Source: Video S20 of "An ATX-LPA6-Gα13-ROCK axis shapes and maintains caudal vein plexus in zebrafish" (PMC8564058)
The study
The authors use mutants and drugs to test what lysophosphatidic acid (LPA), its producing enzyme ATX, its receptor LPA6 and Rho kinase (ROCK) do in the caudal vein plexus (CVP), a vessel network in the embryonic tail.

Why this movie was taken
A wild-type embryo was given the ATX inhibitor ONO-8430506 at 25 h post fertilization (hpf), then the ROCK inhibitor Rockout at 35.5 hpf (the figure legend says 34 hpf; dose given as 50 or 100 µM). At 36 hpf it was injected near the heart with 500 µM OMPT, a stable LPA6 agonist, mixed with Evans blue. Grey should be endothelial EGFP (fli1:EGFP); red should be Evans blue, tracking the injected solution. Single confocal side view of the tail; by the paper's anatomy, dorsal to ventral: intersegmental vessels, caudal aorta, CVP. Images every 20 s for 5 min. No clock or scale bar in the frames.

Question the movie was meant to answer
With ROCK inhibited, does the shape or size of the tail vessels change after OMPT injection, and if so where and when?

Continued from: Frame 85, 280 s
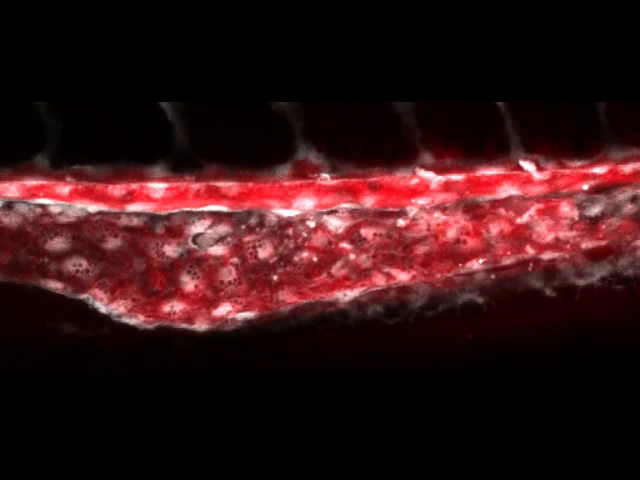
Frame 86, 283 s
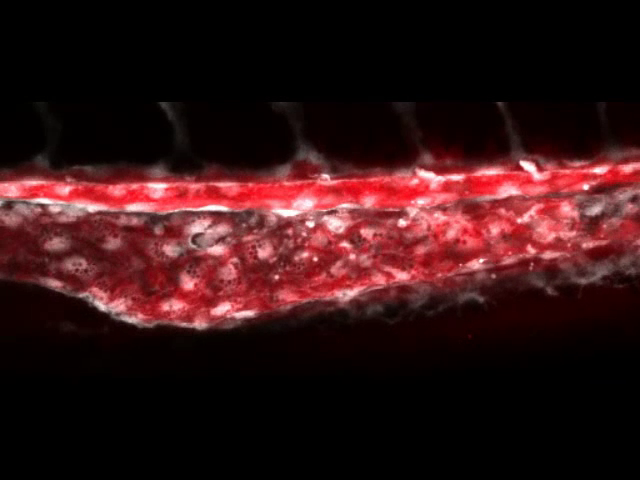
The plexus becomes only marginally shallower and remains one open lumen, so the 280 s frame was a repeated exposure. In one step, the deepest ventral wall moves toward the aorta by about 1% of local depth. Cells just inside it move no more than that, and the oval structure and aortic wall stay put. Each step has been the same size or smaller since 183 s, so the shallowing is slowing, although deep endothelium still sits in dyed plasma.

The ventral cell that gained dark inclusions at 263 s now shows fewer, and a small round EGFP-bright body below the aortic floor becomes clearer. Such changes suggest that the wall is also shifting through the optical plane.

Caudal endothelium has probably had OMPT for 240–260 s without its lumen closing, but it is about a quarter shallower than at the start, compared with about 13% in the deep plexus. The part that met dye first has therefore changed most. Over nearly five minutes the plexus has shown slow, partial narrowing, which fits ROCK acting downstream of LPA6 with some contraction left when it is inhibited.

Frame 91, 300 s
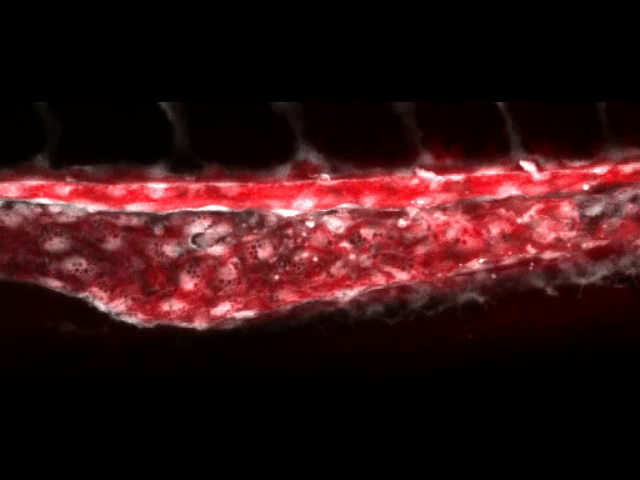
The system did not visibly change. The ventral wall of the plexus, the spread endothelial cells with their dark inclusions, the aorta and the Evans blue gradient all match 283 s. This is most likely the same exposure still on display, so it cannot show whether the slowing shallowing has reached a plateau, and it adds no OMPT exposure time.

As the planned five minutes end, the caudal plexus has lost about a quarter of its depth, the deep plexus about 13% and the heartward end about 5%. The aorta is some 10–20% narrower along most of its length. The plexus stays one open, perfused lumen, and cells keep their spacing along the vessel while ventral cells lie closer to those at mid-depth. The wall moved first and proportionally most where dye arrived first, so a weak contraction after local OMPT exposure is the simplest reading; tail roll or lost filling could add to it. The lack of abrupt narrowing fits LPA6 needing ROCK for a full response. Dye shows only that the solution arrived, and one film without ROCK activity for comparison cannot show how much of the response was blocked.

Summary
The injected solution reaches the tail through the caudal aorta and returns heartward through the CVP. Evans blue fills the aorta by 20 s, the tapered caudal plexus by 40 s, the middle by about 83 s and the deep part weakly from 103 s on. Vessel shape changes in much the same order. The aorta narrows by roughly a tenth at 40 s and ends some 10–20% narrower along most of its length. The caudal CVP wall starts moving toward the aorta at 57 s, the middle at about 83 s, the deep part from about 103–123 s and the heartward end last. Ahead of this movement the deep lumen first sags to about 7% above its starting depth. By the end the caudal plexus has lost about a quarter of its depth, the deep plexus about 13% (nearly 20% from its most sagged state) and the heartward end about 5%. Movement slows after 183 s. Cells keep their spacing along the vessel, but ventral cells move closer to those at mid-depth. The plexus stays one open, perfused lumen. The simplest reading is a weak, slow contraction that follows local arrival of the solution, with ROCK inhibited. In cultured endothelium LPA6 acts on actin through Gα13, RhoA and ROCK (PMC4657331).

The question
Yes, but only partly and slowly. The CVP becomes shallower from caudal to heartward between 57 and 300 s (compare 57, 83, 183 and 300 s), and the aorta narrows slightly. There is no collapse.

In the matching DMSO control (S19), the same sequence is much larger and faster: its plexus loses about 35–45% of its depth, up to about 13% in one 20 s step against 3–6% here, then partly re-widens. Its aorta narrows by about 20–30% and also recovers partly. Rockout therefore goes with a weaker, slower response of the plexus, rather than none, which fits ROCK driving much of the narrowing. The remainder could come from incomplete inhibition or another myosin pathway. Limits: one embryo each, one side view, and intersegmental vessels fading from view early on, so a shift in optical plane or tail roll may add to the measured change. Dye does not report OMPT or LPA6 activity itself.

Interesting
1. The deep plexus bulges by about 7% before it narrows, and the control bulges by about 3–7% just before its stronger narrowing. The caudal plexus may squeeze plasma into the part ahead of it; injected volume could also do this. Moderate confidence. Test: inject dye without OMPT and image full-depth stacks.

2. Clusters of round dark inclusions surround many bright cell centres already at 0 s, so OMPT did not cause them. The DMSO control has them too, apparently smaller and fewer, so Rockout is not required, though it might enlarge them. They could be endothelial vacuoles; some later look dye-tinted. Test: membrane and lysosome markers, with untreated and single-drug embryos imaged at the same depth.

3. An oval, EGFP-bordered structure in the deep plexus holds a grey, dye-poor centre. Its borders and a dark slit are present at 0 s; its outline looks more closed by about 143 s, when a dark crescent shows on its heartward side, while the slit on the caudal side becomes less distinct. A small EGFP-bright ring also appears in the control as its plexus narrows. These could be tissue pillars, which divide this plexus in other embryos (PMC6026200), coming into view or being compressed. Low confidence. Test: rapid stacks with nuclear and membrane labels, checking whether the structure spans the lumen.

